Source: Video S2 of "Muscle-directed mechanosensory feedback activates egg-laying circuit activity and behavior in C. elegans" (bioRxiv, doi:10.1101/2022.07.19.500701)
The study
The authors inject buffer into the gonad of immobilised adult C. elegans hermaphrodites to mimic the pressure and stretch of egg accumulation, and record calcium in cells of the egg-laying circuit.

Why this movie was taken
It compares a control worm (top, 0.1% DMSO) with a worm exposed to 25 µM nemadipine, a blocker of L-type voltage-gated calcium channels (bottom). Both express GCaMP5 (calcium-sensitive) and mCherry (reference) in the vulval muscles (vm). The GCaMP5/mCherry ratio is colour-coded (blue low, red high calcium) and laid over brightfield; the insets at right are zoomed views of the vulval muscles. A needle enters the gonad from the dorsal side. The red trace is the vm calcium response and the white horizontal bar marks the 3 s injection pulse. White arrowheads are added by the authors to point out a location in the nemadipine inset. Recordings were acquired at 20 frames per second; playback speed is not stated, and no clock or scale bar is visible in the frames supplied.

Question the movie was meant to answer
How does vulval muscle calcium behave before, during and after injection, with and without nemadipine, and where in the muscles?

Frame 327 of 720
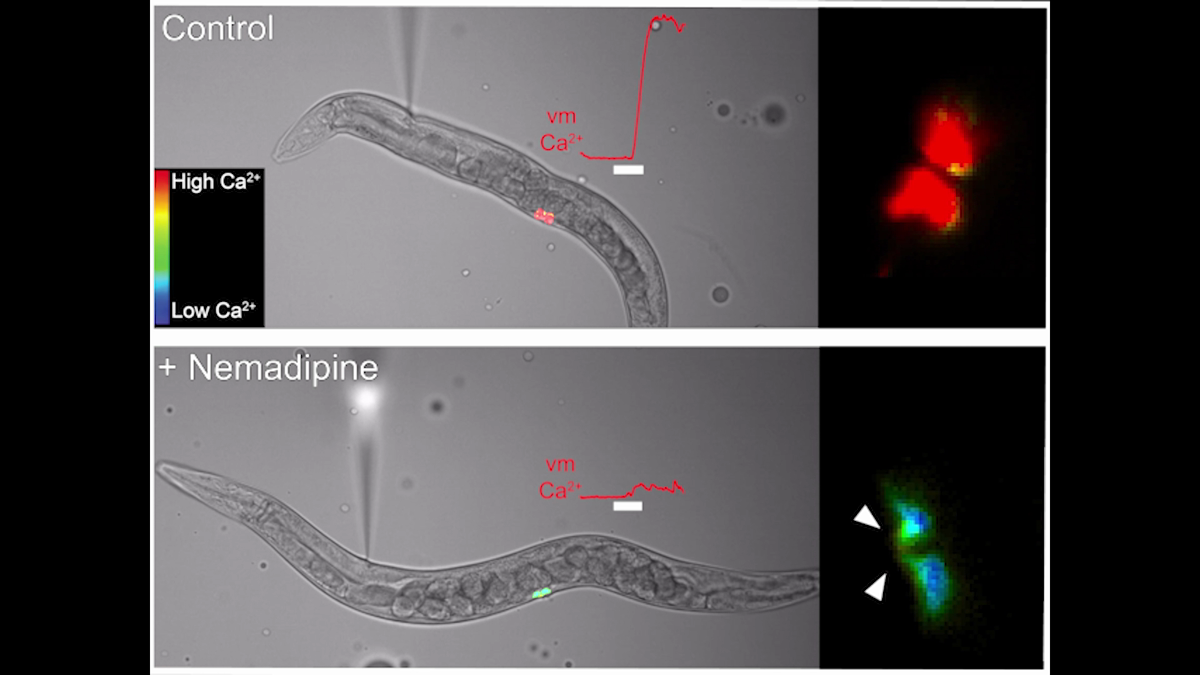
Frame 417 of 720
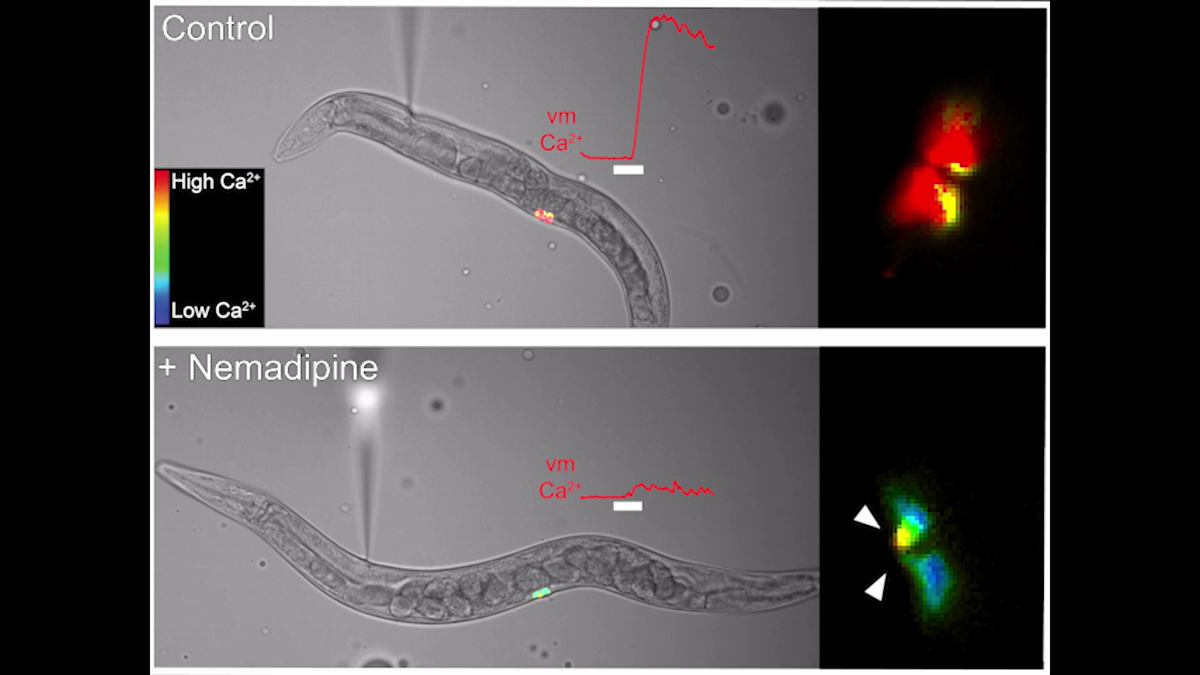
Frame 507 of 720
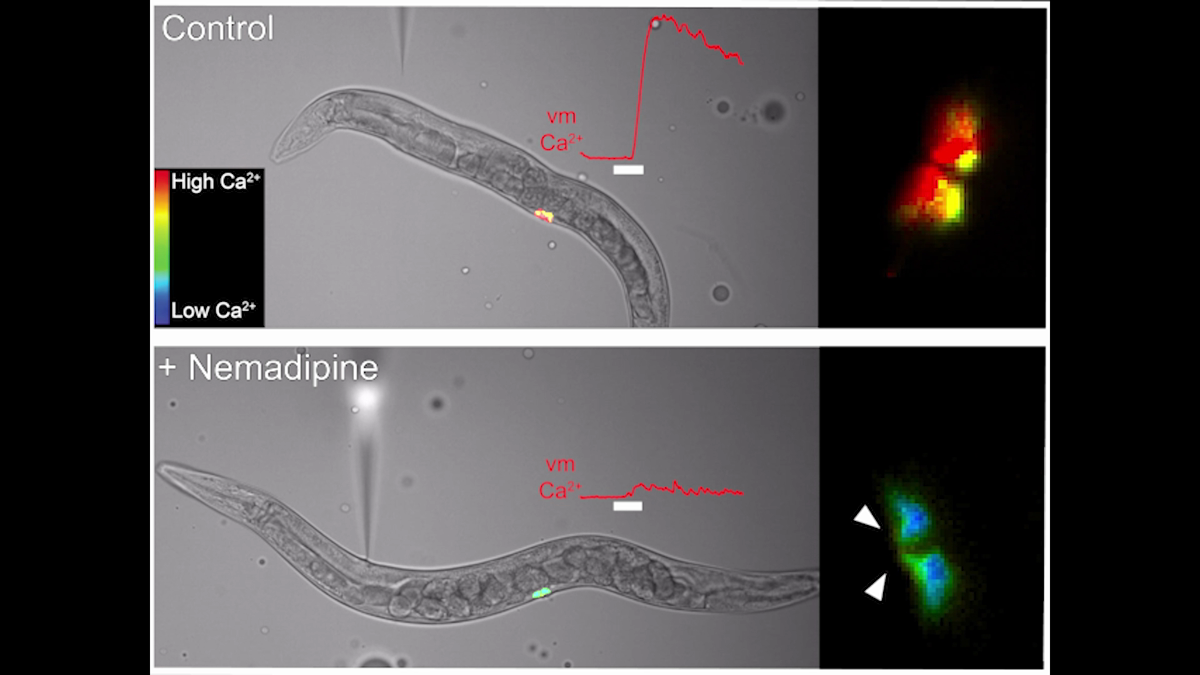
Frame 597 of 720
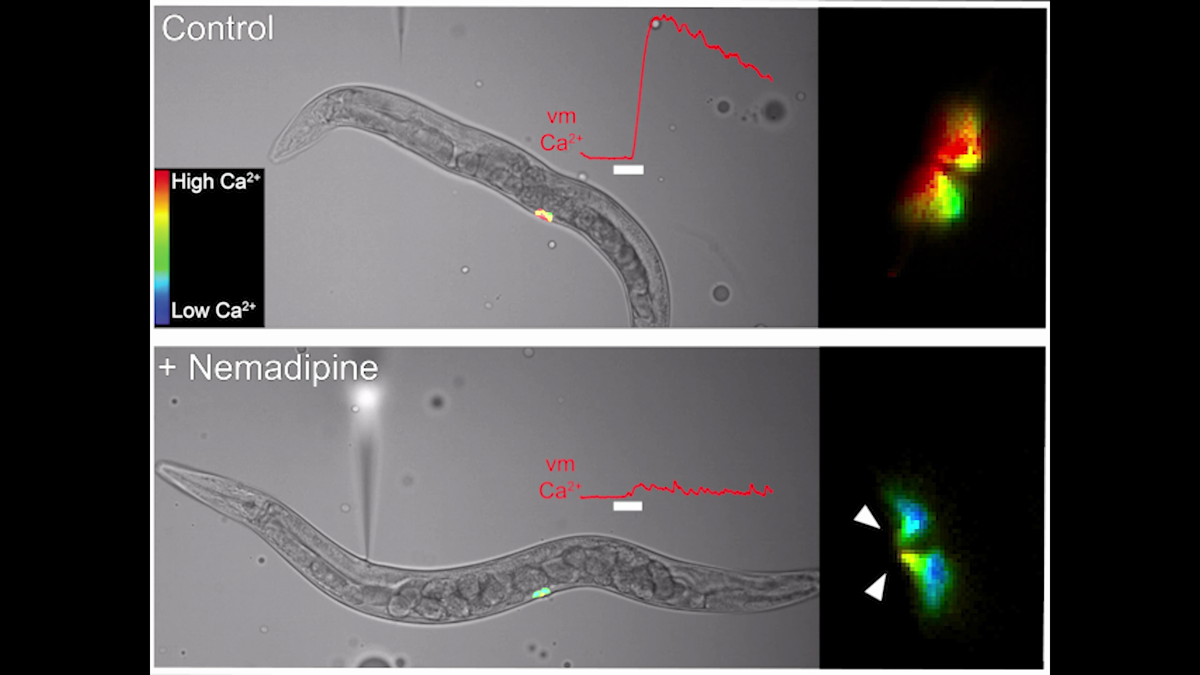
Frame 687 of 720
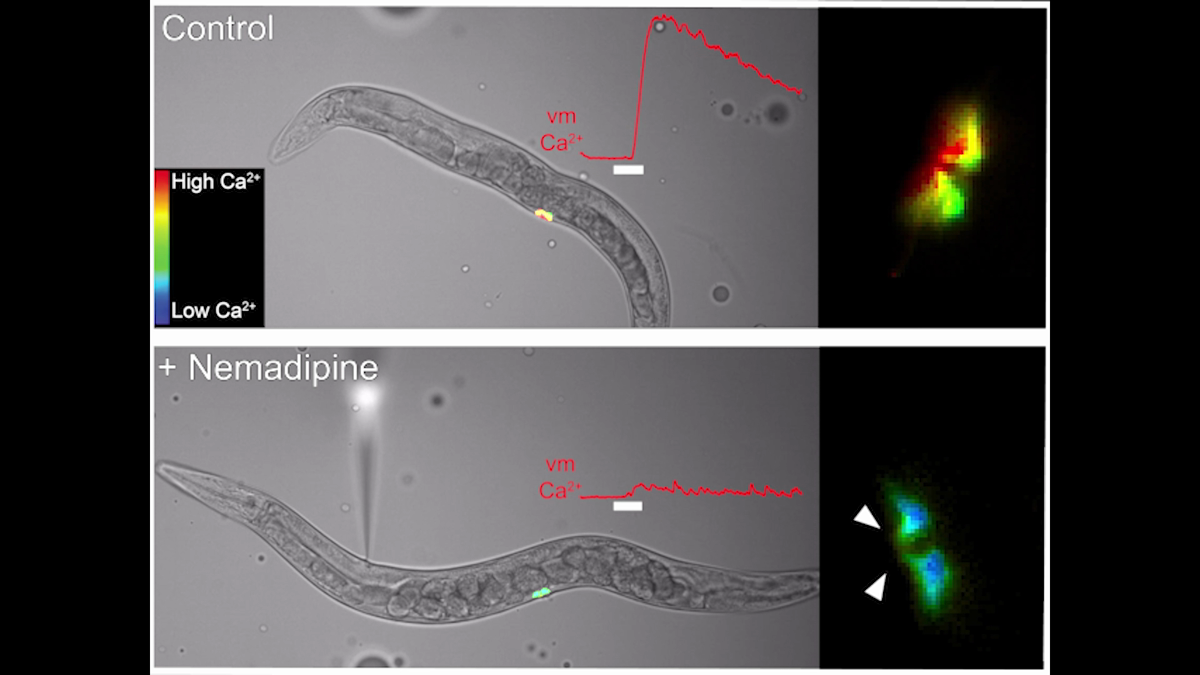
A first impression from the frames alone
The two tips fire together, in sequence, or repeatedly on one side, with dominance switching between sets. Seen: the first large event involves both tips almost at once, later ones appear in one tip only (for example one side in frames 390-417, the other in 452 and 657, both in 575). One side leads for several events, then the other. Inference: there may be at least two separate initiation sites that share drive or coupling only intermittently. In the control the second set joins about 0.3 s after the first, so L-type current may help synchronise the sets as well as enlarge the signal.

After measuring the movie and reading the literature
Two halves of vulval muscle can flicker separately
In one worm with its main muscle calcium channel blocked, the front and back halves of the egg-laying muscle keep producing brief calcium flashes, mostly one half at a time and twice together, and this short record cannot say whether the shared flashes are coincidence or a common trigger.

What could not be tested comes first: there is one nemadipine worm and about 22 s of record, no second worm, no single-cell marker and no silenced neurons. Cause and coupling are therefore open.

The egg-laying opening of C. elegans is pulled apart by an anterior and a posterior set of vulval muscles, each of vm1 and vm2 cells. The control worm answers injection with one large, lasting calcium rise. The nemadipine worm gives a small rise, then brief flashes where the two sets meet. The first reader saw these in one tip or both and proposed two sites with intermittent coupling.

The flashes are real. Decoded with the movie's own colour scale and corrected for motion, there are 8 anterior and 11 posterior full-size events, each rising in about 0.3 s. They form 17 episodes: 15 begin in one tip and 2 in both. In seven single events the other tip stays flat, and residual motion is below one source pixel. So two sites can fire separately in this worm.

Whether they are sometimes coupled is undecided. Both shared events begin in the same decoded frame, against 0.18 expected, p=0.011. But this window was picked afterwards; within two frames p=0.22, within half a second p=0.44, and interpolated onsets give 0.05-0.33 at one frame. Coupling of half the events would have been found nine times in ten; a quarter, only half the time. The evoked rise also starts in both tips together, though the worm was moving then.

Dominance does not switch in blocks: sides change more often than shuffled order gives. The control's posterior muscle follows the anterior by 0.33 s, similar to delayed pairs under nemadipine, so synchronising by L-type current is not shown.

The simplest account is vm1 twitching on two sides. The paper names residual vm1 activity in the legend but plots only whole-muscle values for nemadipine; no other figure splits the tips under the drug. Li and colleagues already classified single, simultaneous and delayed anterior/posterior transients. Collins and colleagues placed twitch calcium at vm1 tips, and Brewer and colleagues describe the sets as unconnected apart from shared HSN input.

Left as new is small: the same mix of single and shared twitches, counted in one immobilised worm under an L-type blocker that may be incomplete. Longer recordings from many treated worms, scored per side, would settle coupling.

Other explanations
1. Occasional shared drive or coupling on top of separate firing (first reader). For: two same-frame pairs, p=0.011; weak pair at 619; evoked rise starts together. Against: with interpolated onsets p=0.05-0.33 at 1 frame and 0.16-0.17 at 2 frames; wider windows p>=0.22. About 45%. Coupling of half or more of events is unlikely (power 90%); a quarter or less would be missed about half the time or more.
2. Fully independent firing. For: all windows of 2 frames and wider. Against: the same-frame result. About 45%.
3. One tip leaving focus or shifting. Against: after frame 291 shift SD is 1.6 x 0.6 display pixels and a source pixel is ~4; both tips stay visible; the change is in colour (ratio), fast up and slower down. Under 3%.
4. Optical bleed between neighbouring tips. May explain small partners (posterior at 391, anterior at 219), not the large single events. Minor.
5. L-type current synchronises the two sets. The control has a single onset with a 0.33 s lag, similar to the delayed pairs under nemadipine (0.25-0.5 s); no evidence for it here. About 10%.
6. Display scaling: the colour map compresses and saturates, so amplitudes are unreliable; onset times are little affected.

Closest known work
Nearest: PMC3601818 (Li 2013; passages opened). Same: scores single anterior or posterior, simultaneous double and delayed double vulval muscle transients; wild-type twitches are sometimes single; vm2-arm mutants have fewer synchronous doubles. Differs: behaving worms, no injection, no L-type blocker. Left as new: that this mix is seen in one injected worm under nemadipine, with counts.
PMC5142809 (Collins 2016; passages opened): twitch calcium strongest at ventral vm1 tips; HSN-less worms show asynchronous anterior/posterior contraction. Differs: moving worms, twitches follow body bends, no channel block.
PMC6363226 (Brewer 2019; passages opened): vm1-only against vm1+vm2 transients; the two sets are described as not physically connected except through HSN synapses on both vm2 arms. Predicts separate firing and allows a shared trigger; no L-type block.
PMC12633729 (passages opened): twitch amplitudes only. PMC12714348 (opened): no relevant match. PMC7341117 (abstract only): vm1 integrity.

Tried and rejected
Went against chance-only firing: same-frame coincidence p=0.011 (0.018 from frame 280); all events including small ones at the lowest threshold p=0.035 circular, 0.065 shuffled; interpolated second-nearest pair p=0.027-0.062. None was planned in advance and several windows were tried.
Went against coupling: wider windows p=0.22-0.46; interpolated 2-frame window p=0.16-0.17; cross-correlation 0.11 at zero lag, p=0.17.
Rejected: blocks of dominance (sides if anything alternate, p=0.10); focus or motion. No frozen or repeated frames in the frame differences. The small posterior event near 433 merges with 443 in the automatic amplitude. My first report said the coincidences match chance; that was too strong.

